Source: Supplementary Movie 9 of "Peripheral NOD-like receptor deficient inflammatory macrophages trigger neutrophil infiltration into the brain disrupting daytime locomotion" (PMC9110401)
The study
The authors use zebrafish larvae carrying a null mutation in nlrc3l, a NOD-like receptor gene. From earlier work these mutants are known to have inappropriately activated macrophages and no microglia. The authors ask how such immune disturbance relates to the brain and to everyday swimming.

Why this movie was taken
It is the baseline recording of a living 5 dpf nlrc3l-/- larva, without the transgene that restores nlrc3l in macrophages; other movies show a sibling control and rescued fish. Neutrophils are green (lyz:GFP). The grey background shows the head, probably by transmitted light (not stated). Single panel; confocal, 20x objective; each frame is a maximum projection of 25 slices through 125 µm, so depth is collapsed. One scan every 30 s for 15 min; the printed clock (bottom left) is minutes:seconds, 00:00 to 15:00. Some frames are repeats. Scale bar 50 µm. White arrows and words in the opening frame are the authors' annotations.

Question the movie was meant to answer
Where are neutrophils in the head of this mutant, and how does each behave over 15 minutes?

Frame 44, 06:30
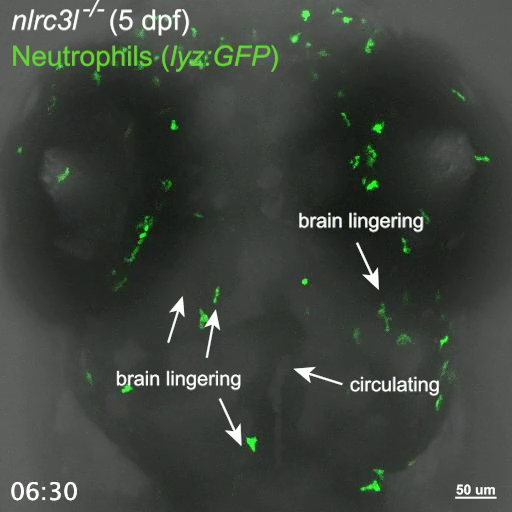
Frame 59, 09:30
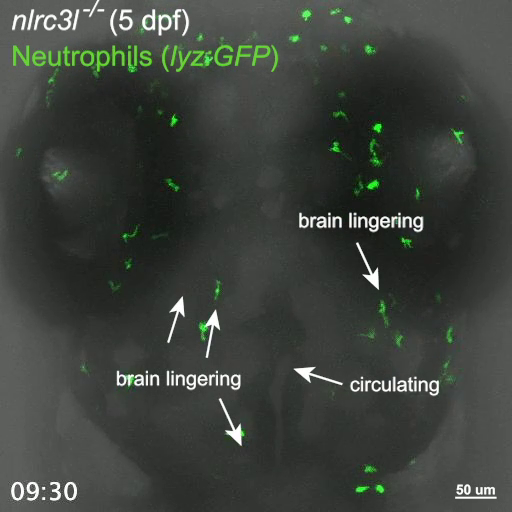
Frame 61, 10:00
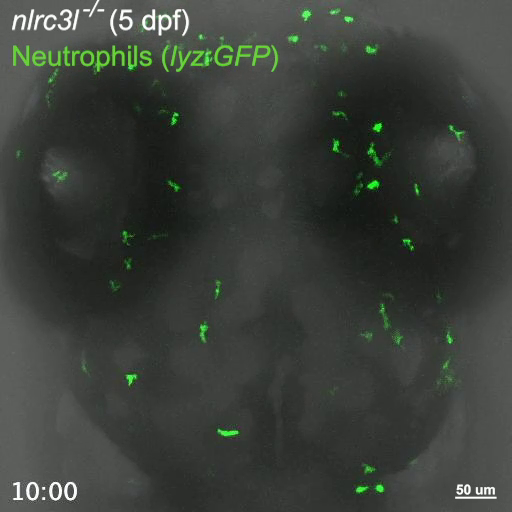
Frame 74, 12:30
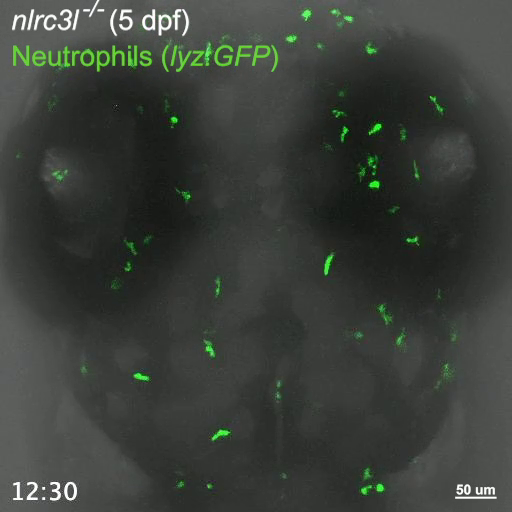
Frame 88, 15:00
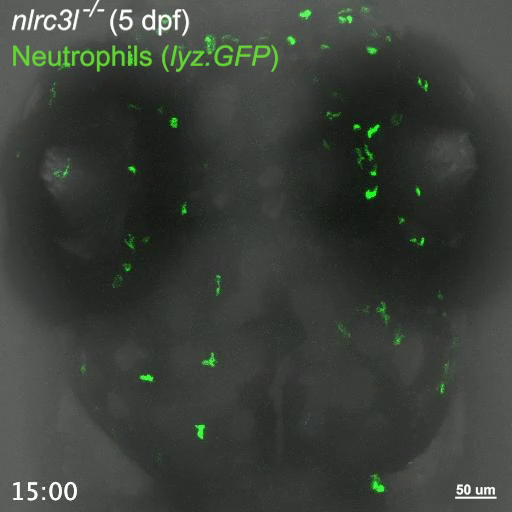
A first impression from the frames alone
The 'circulating' neutrophils look too crisp for free blood flow and may be pausing, rolling or squeezing. Round, unsmeared cells appear at 06:30, 11:00 and 11:30, a smooth curved rod at 12:30, and spaced midline fragments at 07:00. Each is gone in the next scan. In a stack of 25 slices acquired within 30 s, a freely flowing cell should be missed or cut into streaks, so a compact outline implies that the cell was nearly still for about the time of the slices that caught it. The 07:00 fragments sit roughly 13 µm apart. If they are one cell in consecutive slices, it moved at about 10 µm/s or more, which allows rolling or stop-and-go flow. Brief arrest in brain vessels could be a step between circulating and lingering (inference).

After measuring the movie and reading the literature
Crisp outlines do not show neutrophils have paused
Neutrophils seen in a single scan of a mutant zebrafish brain can look sharp merely because each cell is scanned in a few hundredths of a second, so sharpness does not show that they paused; in another movie, one cell of eight brief visitors did sit still for about 90 to 150 seconds and then disappeared.

Neutrophils slow and stop in a vessel before leaving it. The first reader noticed that 'circulating' neutrophils in this nlrc3l mutant look too sharp for free flow and suggested brief arrest as a step between circulating and lingering. The decisive test, neutrophil speed beside red-cell speed in labelled vessels, cannot be run here: slice time is not reported and no vessel is labelled.

The events are real. Three of the reader's five are compact (06:30, 11:00 and a 26 x 10 µm rod at 12:30), one is a chain of three midline fragments 13-14 µm apart (07:00), and one, at 11:30, is a faint streak rather than the round cell described. None is present in the scan before or after, and 0 of 14 isolated tracks in this movie lasted beyond one scan.

The inference from sharpness fails. A laser scan records a cell only during the lines that cross it. Even if each slice took the full 1.2 s available, a 10-14-line cell is crossed in about 23-33 ms (calculation, assuming 512 lines and no frame averaging). At 100 µm/s it would blur by 2-3 µm, near the file's resolution. The microscope also offers resonant scanning; the mode used is not stated. Scanner motion can lengthen flowing cells (PMC6610068), so the rod may be squeezed or stretched.

Chains suggest movement during the stack. Movie 12, a rescued mutant, has one with 23-24 µm steps, although its brightness is uneven. Speeds are bounded only below, at about 11 and 20 µm/s, so slow rolling and normal flow both fit. Two sibling movies had no such events in the interior, but siblings have fewer neutrophils, and the paper finds no significant effect of rescue on circulating counts in mutants.

The idea of pausing gains one case. In Movie 8, 1 of about 8 isolated short-lived events was a smooth bean-shaped cell that appeared at 26:00, shifted about 1.2 µm over four scans, and was gone at 28:00. Movies 9, 11 and 12 gave none. Its stillness for 90-150 s is seen; its place inside a vessel is inferred; its cause and any link to the mutation or to lingering are untested.

The source paper counts circulating and lingering cells (Fig. 7, Supplementary Fig. 10), and I found no mention of pauses. PMC8453019, the nearest paper opened, describes the arrest cascade and zebrafish neutrophils but not brain-vessel pauses in what I read. Capillary arrest is reported in mice (abstract only). What is left as new is one cell in one animal.

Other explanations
1. The 3 sharp Movie 9 cells were arrested or rolling (about 20%). For: smooth compact bodies; chain speed allows rolling; a pause exists in Movie 8. Against: shape cannot establish it; 0 of 14 tracks persist. Pauses shorter than 30 s remain open.
2. The 12:30 rod is a cell squeezed in a capillary (about 50% for that event) or stretched by moving along the slow scan (about 35%). PMC6610068: apparent size = true size x Vscan/(Vscan - V). At the slowest scan, about 500 µm/s, doubling needs roughly 250 µm/s or more (calculation; slow axis assumed vertical). Not separable.
3. The 07:00 fragments are separate cells (about 15%). For: the non-monotonic Movie 12 chain. Against: graded brightness and even spacing.
4. Compression, splice or display artefact (<3%). Against: both copies of each scan agree, and independent movies show the same kind of event.
5. The Movie 8 cell is a parenchymal cell crossing the imaged depth (about 25%). For: no vessel label, 50 µm stack, slight shape change over the four scans. Against: a whole smooth body appears and vanishes between scans while barely shifting; nearby lingering cells are ragged and persist.

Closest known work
Nearest opened: PMC8453019 (passages) reviews the capture-rolling-arrest cascade, tracks neutrophils in the head of 5 dpf zebrafish, and images circulating neutrophils in the caudal vein. Differs: CD18 gene, no brain-vessel pauses in the passages read. Left as new: one neutrophil in an nlrc3l mutant brain still for 90-150 s and then gone.
PMC9110401 (source, opened): same movies; counts circulating and lingering cells without speed or arrest.
PMC6610068 (opened, passages): scanner motion changes the apparent size of flowing red cells; same physics, mouse line scans, not neutrophils.
Not opened, abstracts only: PMC11710454 (neutrophils obstruct about 2% of cortical capillaries in an Alzheimer's mouse model; same kind of arrest), PMC11537984 (immune-cell stalling with pericyte constriction), PMC11526934 (leukocyte adhesion after stroke in diabetic mice).
Searches for zebrafish brain-vessel rolling or pausing gave no match in titles and abstracts of the open archive; this does not show that none exists.

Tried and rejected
- Stillness from roundness: rejected, line-crossing time is tens of milliseconds or less.
- Chain spacing as a speed: only a lower bound, slice time is not reported.
- Multi-scan pauses: 0 of 14 isolated tracks in Movie 9, 0 of 14 in Movie 11, 0 of 4 in Movie 12. A similar tracker found the four-scan cell in Movie 8, so such a pause can be detected; thresholds and link radius differ between the 20x and 40x movies.
- Movie 8 pairs at 22:30/23:00 and 24:30/25:00 (about 20 µm apart in 30 s) as slow creeping: not separable from two cells in one vessel.
- A looser detector (17 objects in Movie 8, 23 in Movie 11) also caught parts of lingering cells; not used as cell counts.
- Sibling absence as a control for pausing: weak. Siblings have fewer neutrophils in all, and there is no 6 dpf 40x sibling movie, so mutant-specificity is not testable.

